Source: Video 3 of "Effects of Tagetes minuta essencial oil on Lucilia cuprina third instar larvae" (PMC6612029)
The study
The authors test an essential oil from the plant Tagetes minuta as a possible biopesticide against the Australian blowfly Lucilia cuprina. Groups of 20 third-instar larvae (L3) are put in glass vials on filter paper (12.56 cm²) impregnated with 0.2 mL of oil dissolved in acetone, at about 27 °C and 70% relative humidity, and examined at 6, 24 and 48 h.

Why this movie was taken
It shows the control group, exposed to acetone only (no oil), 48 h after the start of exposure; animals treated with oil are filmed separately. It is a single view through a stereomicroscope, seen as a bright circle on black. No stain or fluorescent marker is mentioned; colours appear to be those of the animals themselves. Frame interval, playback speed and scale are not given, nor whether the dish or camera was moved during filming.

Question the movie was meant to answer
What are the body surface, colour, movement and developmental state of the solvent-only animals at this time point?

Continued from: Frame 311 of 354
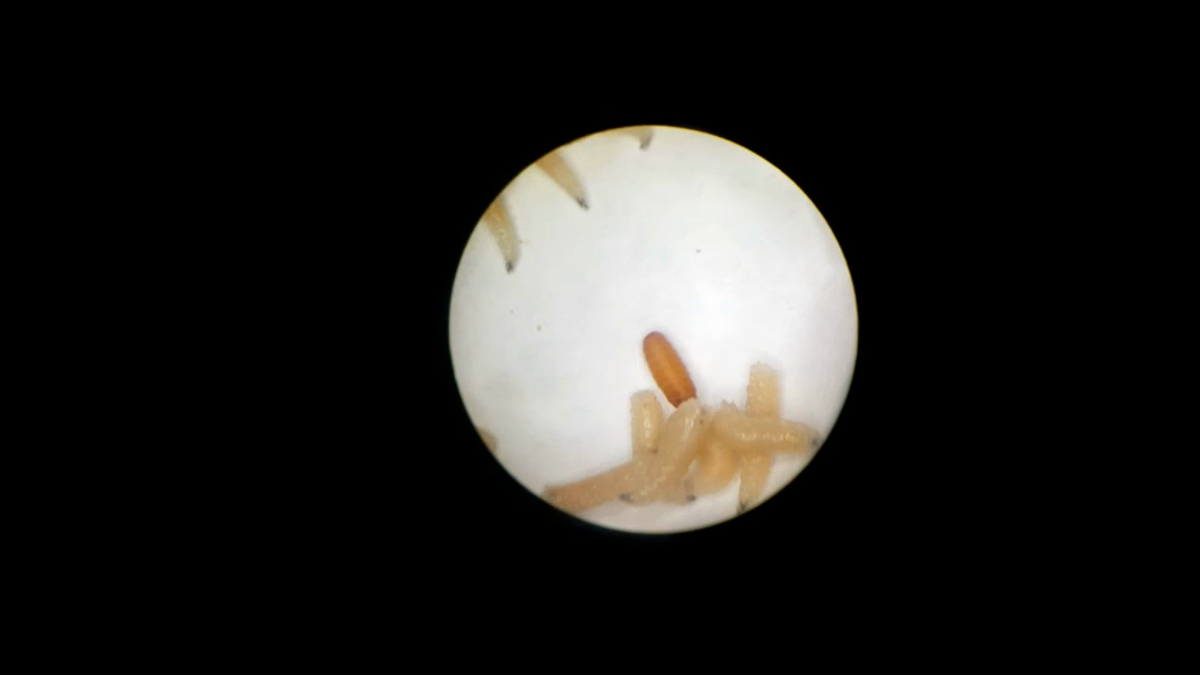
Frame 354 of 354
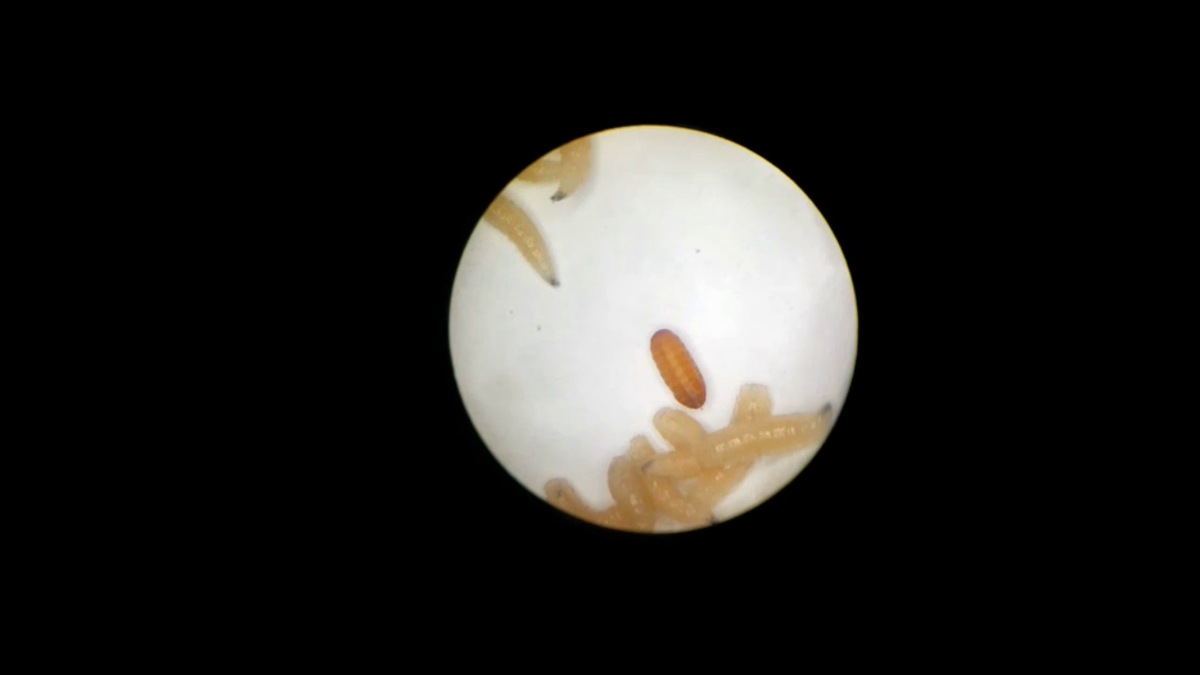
The larvae are still crawling and probing as the movie ends. The crawler swings its rear away from the puparium and draws toward the rim. This uncovers a curled companion with paired brown rear marks that fit spiracles. Dark mouthparts appear inside that curl, then push out over the neighbouring trunks while the rear moves toward the puparium, probably as longitudinal muscles relax and haemolymph drives the front forward.

The sideways larva keeps a blunt, brown-marked rear at the rim, and a dark mouthpart tip appears at its other end against the crawler's flank. The upright larva is exposed along most of its length as the bodies part: its spiracle-marked rear is nearest the puparium and the probing snout is its own head, still working toward the rim.

The puparium slides and swings by about 10° while the crawler leaves, then stays still with its rings clear, the best evidence yet that its earlier turns were passive. At the far rim, a larva blunts, thrusts out its head and bends.

At 48 h, these acetone-only animals show one tanned puparium among pale, extensible, active larvae without obvious lesions.

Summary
A blowfly maggot is a soft, pressurised tube: segmental muscles work against haemolymph to extend, bend and shorten it, and mouth hooks probably anchor the head as the rear is drawn up. At pupariation, known to be triggered by ecdysone in flies, the larva shortens and its cuticle hardens and tans. Only frame numbers are available for timing, and many frames between about 63 and 201 are repeats, so the suddenness of movements there cannot be read.

At frame 1, one animal had already pupariated among pale larvae. Crawling was clear by frame 23, and by frames 88–91 one larva had climbed over another and probed the puparium. An arched larva gave up its arch around frame 100, then crawled to and past the puparium (frames 160–240), so its arch was a reversible posture. From about frame 235, larvae crossed, curled and extended in a crowded group beside the puparium, and they were still active at frame 354. The puparium was turned repeatedly, through more than 130° overall, while neighbours touched it, but kept its shape, and it held still within about 1° from frame 319, once the crawler had left, so it moved passively. No other visible larva pupariated.

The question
The acetone-only larvae have pale, flexible cuticle without obvious lesions (frames 91, 169, 259). Dark tips are probably mouthparts, and paired brown rear marks probably spiracles. The larvae crawl, probe and re-extend throughout (frames 23, 100, 181, 354). One animal is a tanned, undeformed puparium from frame 1 to 354, its rings visible once the image sharpens.

The movie answers clearly for movement, overall colour and the presence of both larvae and a puparium. It answers only partly for surface condition, because resolution and overlap could hide small lesions, and for the developmental state of the group, because not all 20 animals can be counted. Adult emergence and any acetone effect cannot be judged without follow-up and an untreated group.

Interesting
1. The larvae show no dark, food-filled crop through the body wall (frames 91, 169), although a yellowish patch appeared in one at frame 160. They may be post-feeding, with fat body making the trunk opaque. Confidence is moderate; dissecting the crop and measuring ecdysteroids would test this.

2. Larvae repeatedly touch and climb over one another, and by frames 259–354 most visible ones are massed on one side of the puparium, although up to three more probe from the opposite rim after frame 300. This could be attraction by touch or chemical cues, or a shared response to light or the dish; post-feeding larvae of another blowfly, *Calliphora vicina*, turn strongly away from light (PMC11793127). Confidence is low for attraction; tracking larvae in darkness, alone, and with washed or inert dummies would separate these.

3. One sibling is fully tanned while the others stay fully mobile. Ordinary differences in age or size could explain this, or moisture and crowding could delay the rest. The asynchrony is certain, its cause unknown. Time-lapse of weighed, age-matched larvae, with and without acetone and at several densities and humidities, would test it.

